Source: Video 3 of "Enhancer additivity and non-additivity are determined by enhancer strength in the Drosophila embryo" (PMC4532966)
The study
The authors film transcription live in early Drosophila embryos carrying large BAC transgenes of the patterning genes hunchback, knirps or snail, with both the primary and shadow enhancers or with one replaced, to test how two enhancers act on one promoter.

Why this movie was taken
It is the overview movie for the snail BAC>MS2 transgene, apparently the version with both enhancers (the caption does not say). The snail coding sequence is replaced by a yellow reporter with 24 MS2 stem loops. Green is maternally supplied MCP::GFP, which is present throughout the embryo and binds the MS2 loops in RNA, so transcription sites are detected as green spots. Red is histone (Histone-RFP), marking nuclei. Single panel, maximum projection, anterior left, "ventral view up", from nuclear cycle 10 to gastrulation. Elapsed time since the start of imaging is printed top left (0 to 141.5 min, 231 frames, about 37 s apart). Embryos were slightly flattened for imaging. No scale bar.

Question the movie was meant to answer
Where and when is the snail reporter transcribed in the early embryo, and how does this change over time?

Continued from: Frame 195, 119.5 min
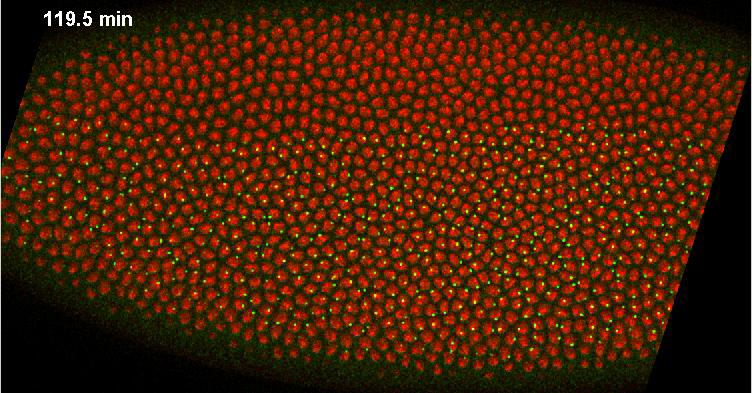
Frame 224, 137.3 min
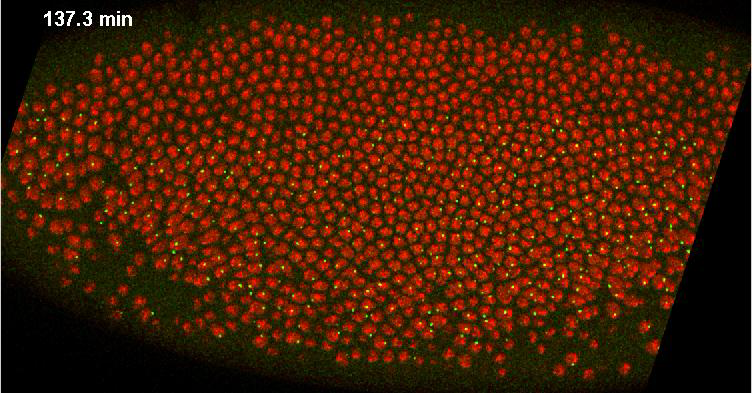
The embryo now appears to be beginning gastrulation, after *snail* reporter transcription has already been falling for some time. MCP::GFP spots decline steadily from the start of this interval, dropping by about two fifths by 137.3 min: about 90 percent of nuclei in the band's centre are active at 119.5 min, 65 percent at 131 min and half at 136 min, and the remaining spots dim. The number of nuclei there barely changes, none condense, and background MCP::GFP falls only a few percent, so sinking, division or bleaching cannot explain most of the loss. Initiation probably falls. Repression by accumulated Snail is one candidate: in fixed embryos, negative autoregulation of *snail* depends on the proximal enhancer [PMC12135202]. The dorsal border holds roughly in place but fills less completely.

Nuclei stay evenly spread until about 128 min. They then thin out within the far part of the visible band, first toward the anterior by 131 to 134 min and then toward the posterior. By 137.3 min patches almost empty of nuclei lie beside crowded, overlapping ones, with mid-embryo nuclei still in place between them. Cells there probably constrict apically and lengthen, carrying nuclei below the imaged layer. In the study's *hunchback* embryo, paired patches like these join into a strip that closes as the ventral furrow, so they are probably its first sign here. No closed furrow is visible yet.

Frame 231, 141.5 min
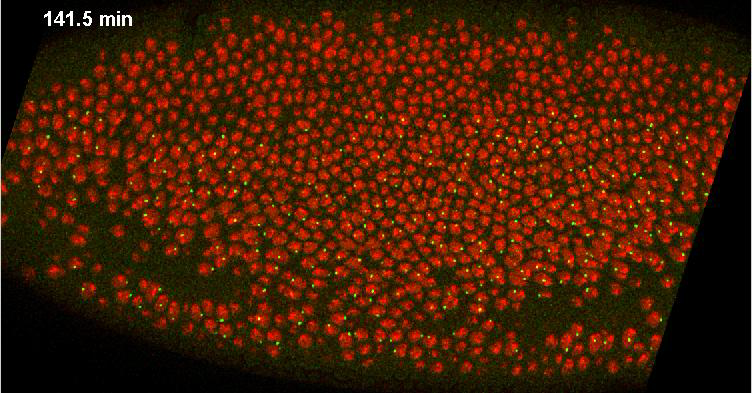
The embryo is now probably forming its ventral furrow, with the *snail* reporter still firing on both sides. The nucleus-poor patches, separate at 137.3 min, lengthen along the anterior-posterior axis, and the posterior one becomes a clear strip by about 140 min. Mid-embryo nuclei still partly bridge the strips, as in the study's *hunchback* embryo a few minutes before its furrow closes. Nuclei on the far side enter view and gather into a row, most clearly from 139 to 141.5 min, and many carry MCP::GFP spots. Far-side nuclei travel more than one nuclear spacing in these 4 min, while those at the near dorsal border move about half as much or less. This fits lateral cells being drawn in as ventral cells constrict apically and their nuclei move below the imaged depth, probably through myosin activity downstream of Twist and Snail. Neither membranes nor a closed furrow is visible.

The strips lie inside the active band and probably mark the ventral midline, but about 14 nuclei separate them from the near border, against the 9 per side assumed in one mesoderm model [PMC8896829]. Their exact position is therefore uncertain.

The fall in activity slows: about half the nuclei in the band's centre still carry spots, fewer in the anterior, so transcription is reduced but not off when filming ends.

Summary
Dorsal and Twist activate *snail* in ventral nuclei, and MCP::GFP spots mark nascent reporter RNA. Syncytial mitoses interrupt this transcription and interphase length limits it. At 0 min, probably cycle 10, active nuclei are scattered. Four divisions follow (about 3, 15, 30 and 53-58 min), the later ones clearly sweeping inward from both ends. Spots fade as chromosomes condense and return about 5-8 min after local anaphase. Detectable transcription lasts about 3-4 min in probable cycle 11, 6 min in cycle 12 and 13 min in cycle 13, while the active nuclei resolve into a ventral band. In cycle 14 the ends restart just before 60 min, mid-embryo by about 65 min, and the band is continuous by about 70 min. Activity dips around 91 min, recovers, and peaks near 103-111 min, while the dorsal edge fills in and gains about one row of nuclei. It then declines, slowly at first and steeply from about 122 min, until about half the nuclei in the band's centre are active at 136 min. Nuclei leave the surface along elongated strips from about 131 min, so the decline begins well before visible gastrulation. The strips probably mark the forming ventral furrow, since active nuclei lie on both sides at 141.5 min and the study's *hunchback* embryo makes its furrow the same way.

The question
The movie answers the question clearly for timing and for the near border, and partly for the whole domain. The reporter fires in scattered nuclei at 0 min, favours one flank by 12.2 min, forms a ragged ventral band by 25.1 min, and is sharply bordered by 101.7 min. It is silent after each mitosis (17.7 min), restarts from the ends (35.4 min), refills mid-embryo (65.6 min), and is reduced but still on at 141.5 min. The opposite border is mostly out of view, and both embryo ends are cropped. Spots show nascent RNA, not accumulated mRNA or Snail protein, and one embryo cannot show what each enhancer contributes.

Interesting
1. At 0 min active nuclei span the full visible width, including regions later silent. Early activation may be permissive, before Dorsal and dorsal-side repression set limits. The scatter is clear, its cause uncertain. Test: film cycles 9-11 in *dorsal* mutants and after Zelda depletion, and with each enhancer removed.

2. Reactivation follows local mitotic exit, so end nuclei start first three cycles running, weakly in cycle 12 and clearly in 13 and 14. The lag may reflect import of activators and polymerase loading. I am confident of the order, less of the cause. Test: image tagged Dorsal, Zelda and polymerase with MS2, and alter the wave by manipulating Chk1 or temperature.

3. Spots decline from about 111 min in nuclei still in view and not dividing, some 20 min before any nuclei sink. Background MCP::GFP falls only a few percent, so bleaching explains little. Snail autorepression, which depends on the proximal enhancer in fixed embryos [PMC12135202], or fading activators could explain the decline; depth of the spots might contribute. I am confident of the decline, less of its cause. Test: film the BAC in *snail* mutants and without the proximal enhancer, with deeper stacks and a constitutive MS2 control.

